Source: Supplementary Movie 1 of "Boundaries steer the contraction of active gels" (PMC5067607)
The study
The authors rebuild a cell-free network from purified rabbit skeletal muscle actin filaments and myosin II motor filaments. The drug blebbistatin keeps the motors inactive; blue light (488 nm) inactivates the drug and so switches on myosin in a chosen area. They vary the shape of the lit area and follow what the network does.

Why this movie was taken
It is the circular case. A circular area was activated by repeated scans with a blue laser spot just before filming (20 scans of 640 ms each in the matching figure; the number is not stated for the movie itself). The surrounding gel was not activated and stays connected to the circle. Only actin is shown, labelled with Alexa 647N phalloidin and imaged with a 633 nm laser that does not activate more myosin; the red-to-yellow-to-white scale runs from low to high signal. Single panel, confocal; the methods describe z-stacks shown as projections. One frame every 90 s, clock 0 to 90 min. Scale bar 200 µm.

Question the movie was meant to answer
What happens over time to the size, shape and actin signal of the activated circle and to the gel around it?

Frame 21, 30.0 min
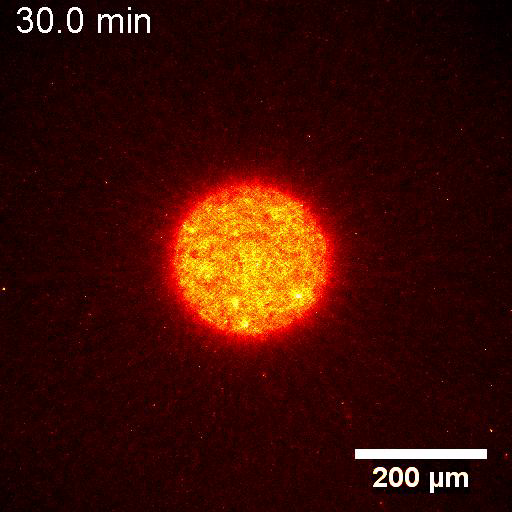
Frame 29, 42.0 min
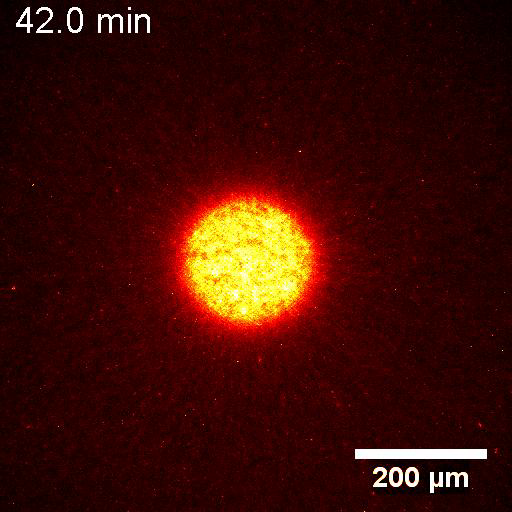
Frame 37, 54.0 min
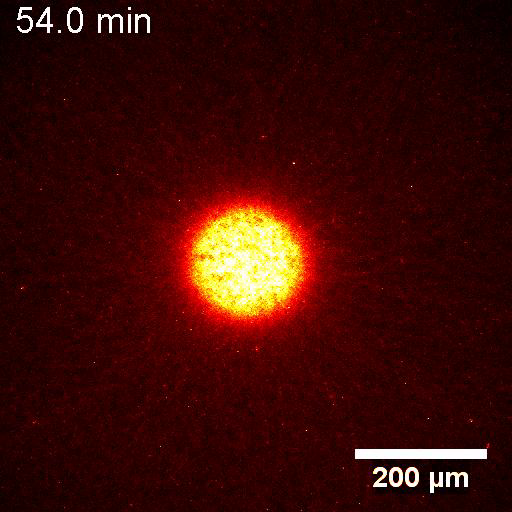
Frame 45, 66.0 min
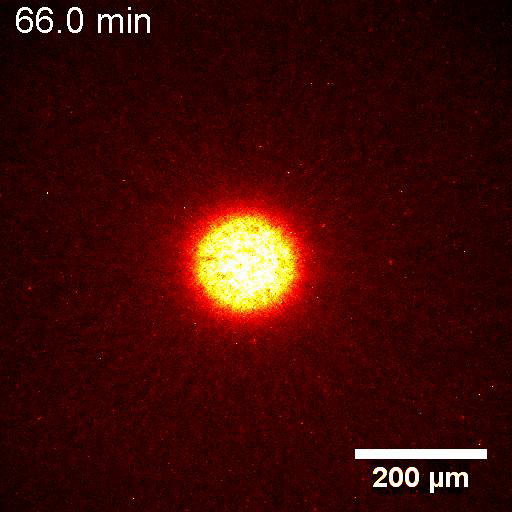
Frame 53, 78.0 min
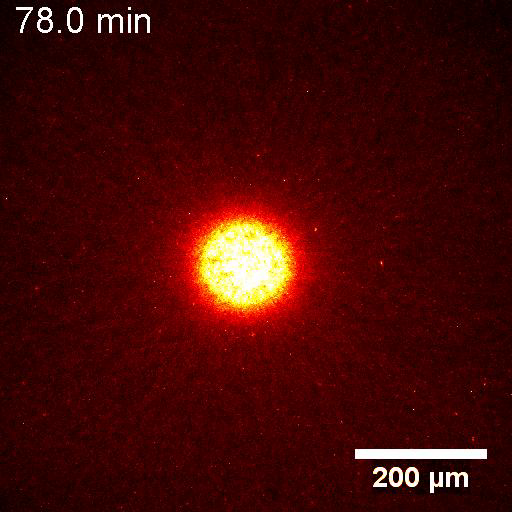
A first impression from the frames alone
The unlit gel's inward movement changes from fading with distance to nearly uniform, and late on slightly exceeds that of the lit gel's own rim. Seen: early tracer displacement falls roughly inversely with distance (about 10, 8, then 5 µm going outward at 10.5–13.5 min). From 54 min it is nearly flat (about 13–14 µm at 54–66 min and 11–12 µm at 66–78 min, at all distances). At 78–90 min it is 8–12 µm, against about 7 µm expected at the lit rim. Established: a plain elastic sheet pulled by a central disc should show displacement fading outward. Inference: two mechanisms fit. Radial filaments that hardly stretch but buckle sideways would give equal displacement at all distances and strong hoop compaction near the disc, with no extra motors needed. Weak myosin activity in the unlit gel could instead explain movement larger than the rim's. The gradual change suggests that the gel's mechanical state altered as it was strained, or that motor activity spread outward. The excess over the rim depends on extrapolating the lit rim from internal patches, so it is weaker than the flattening itself.

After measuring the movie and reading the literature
Pull spreads outward late through unlit actin gel
In both movies available, unlit gel around a contracting actin patch at first moves inward mainly close to the patch, and over an hour the motion spreads until gel hundreds of micrometres away moves as fast as, then slightly faster than, gel nearer the patch; why is not settled.

When a patch of actomyosin gel is switched on by light, it drags in the inactive gel around it. The first reader noticed that this dragging changes: early it fades with distance, late it is almost equal everywhere and finally slightly faster far out than at the patch's edge. Measurement confirms this for the disc, and the flattening and mild inversion for the rectangle as well: 2 of 2 movies, one gel each.

Around the disc, inward speed outside the rim first falls steeply (exponent about -2), passes -1 near 12 min, -0.3 near 42 min and zero near 69 min, ending near +0.1. So 'inverse with distance' holds only in passing, and there is no switch. At 75-90 min speed rises from 0.81 µm/min at 145 µm to 0.89 at 328 µm. Gel that began at the disc's edge then moves at about 0.56; the excess over the rim is 12-45% depending on where the rim is placed. All eight directions agree, as do the few bright specks, and artificial motions are recovered. In the rectangle, gel 260-320 µm away on the short axis is nearly still at first and by 39-56 min moves as fast as gel close by.

What is untested comes first for the cause: no unlit gel was filmed and the gel's outer edge is out of view. The reader offered instant rope-like pulling or motor activity outside. Rope-like pulling alone fails, because motion arrives late: the speed peak comes at 6 min for gel starting at 220 µm and 20 min at 360 µm. A delayed, diffusion-like spread of strain, in a gel that barely resists circumferential squeezing, captures the flattening. The excess needs an addition. A passive sheet with a yielding edge near 1.15 mm and a fixed-edge sheet with slow contraction of 0.1-0.15% per min fit equally well (rms 0.126 and 0.123). Fixed-edge passive models give no excess. I lean to the passive version because it needs no extra motors, but outer contraction remains open.

The paper analyses velocity only inside the lit region, treats the outside as static springs, and mentions deep penetration of strain only in a channel. Nearest opened work shows local light activation with flow becoming localised at the boundary (PMC5007339), poroelastic relaxation in fully active sheets (PMC6018151) and buckling-lengthened force range (PMC9280074). What is left as new is the time-changing field in the unlit surround. An unlit control and a wider field would decide its cause.

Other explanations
1. Delay plus slow contraction of the unlit gel (scattered blue light, loss of blebbistatin, strain recruiting motors). About 30%. For: adding an affine inward contraction of about 0.001 per min to a fixed-edge, no-hoop model gives rms 0.123 and ratio 1.31; a ramp from zero to 0.0015 gives 0.125 and 1.44, as good as the passive fit of 0.126. With full hoop stiffness it still gives 0.161. Late radial strain rate is slightly negative (-0.0003 to -0.0006 per min). Against: not required; the added term is kinematic, not derived from forces, and uniform activity with a truly fixed edge would cause no motion. The paper states 633 nm does not inactivate blebbistatin but shows no unlit control.

2. Instant rope-like pull by buckling fibres alone (the first reader's first option). About 3%. Against: cannot give the early steep profile, lag or excess (rms 0.48). Weak hoop resistance is favoured as an ingredient in every model family.

3. Gradual change of the gel by strain (stiffening, alignment, creep). About 20% as the main cause; overlaps the best explanation and cannot be separated here. Radial texture is visible by eye but alignment was not measured.

4. Artefact (drift, correlation bias, saturation). Under 3%: drift solved or cancelled, zero-motion tests pass in both movies, sectors agree.

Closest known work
Nearest: PMC5007339 (opened, passages; its figures not viewed). Light-activated circles in blebbistatin-treated actomyosin, speed plotted against distance from the centre, stress propagating outside the area. Differs: 2D system, 9-37 µm regions, minutes; flow becomes localised at the boundary with time, the opposite trend. Since its Fig. 2d may extend beyond the lit area, some outside profile could be printed there.

PMC6018151 (opened, passages): actomyosin sheets are poroelastic with diffusive stress relaxation; contraction starts at the edge and moves in. Same physics of delay; differs in being wholly active with no passive surround.

PMC9280074 (opened, passages): simulated fibre networks, buckling changes radial stress decay from r^-2 to r^-1. Same weak-compression ingredient; static, no lag.

PMC10131159, PMC11244807: abstracts only.

Left as new: the measured, time-changing speed profile in the unlit surround, from steep to flat to slightly inverted, in two geometries. Eight searches found no such report; the search covers open titles and abstracts only.

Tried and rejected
- Instant elastic 1/R and instant inextensible profiles: rms 0.49 and 0.48.
- Linear elastic diffusion with fixed far edge: falls outward at all times, rms 0.44. Hoop-free with fixed edge: flat late, no excess, rms 0.22.
- My own earlier preference that the passive free-edge model disfavours outer contraction: withdrawn, since a finer grid and an added-contraction model fit equally well.
- Drift or correlation bias: rejected by joint drift solution, opposite-side subtraction, zero and warp tests.
- One-sided effect or nearby wall on one axis: all 8 sectors alike late.
- Thresholded disc radius as rim: the halo makes it grow late (90 to 94 µm); replaced by material tracking and local PIV.
- Intensity as density: the far background rises late, but display step and unknown offset forbid use; this brightening is unexplained.
- Whole-field radial fit for Movie 2 gave a less clear early pattern because the rectangle's long axis lies within it ('all' column: 1.05 to 0.77 at 0-10 min); short-axis columns used instead.
- A model script crashed after printing its first table and was rerun.

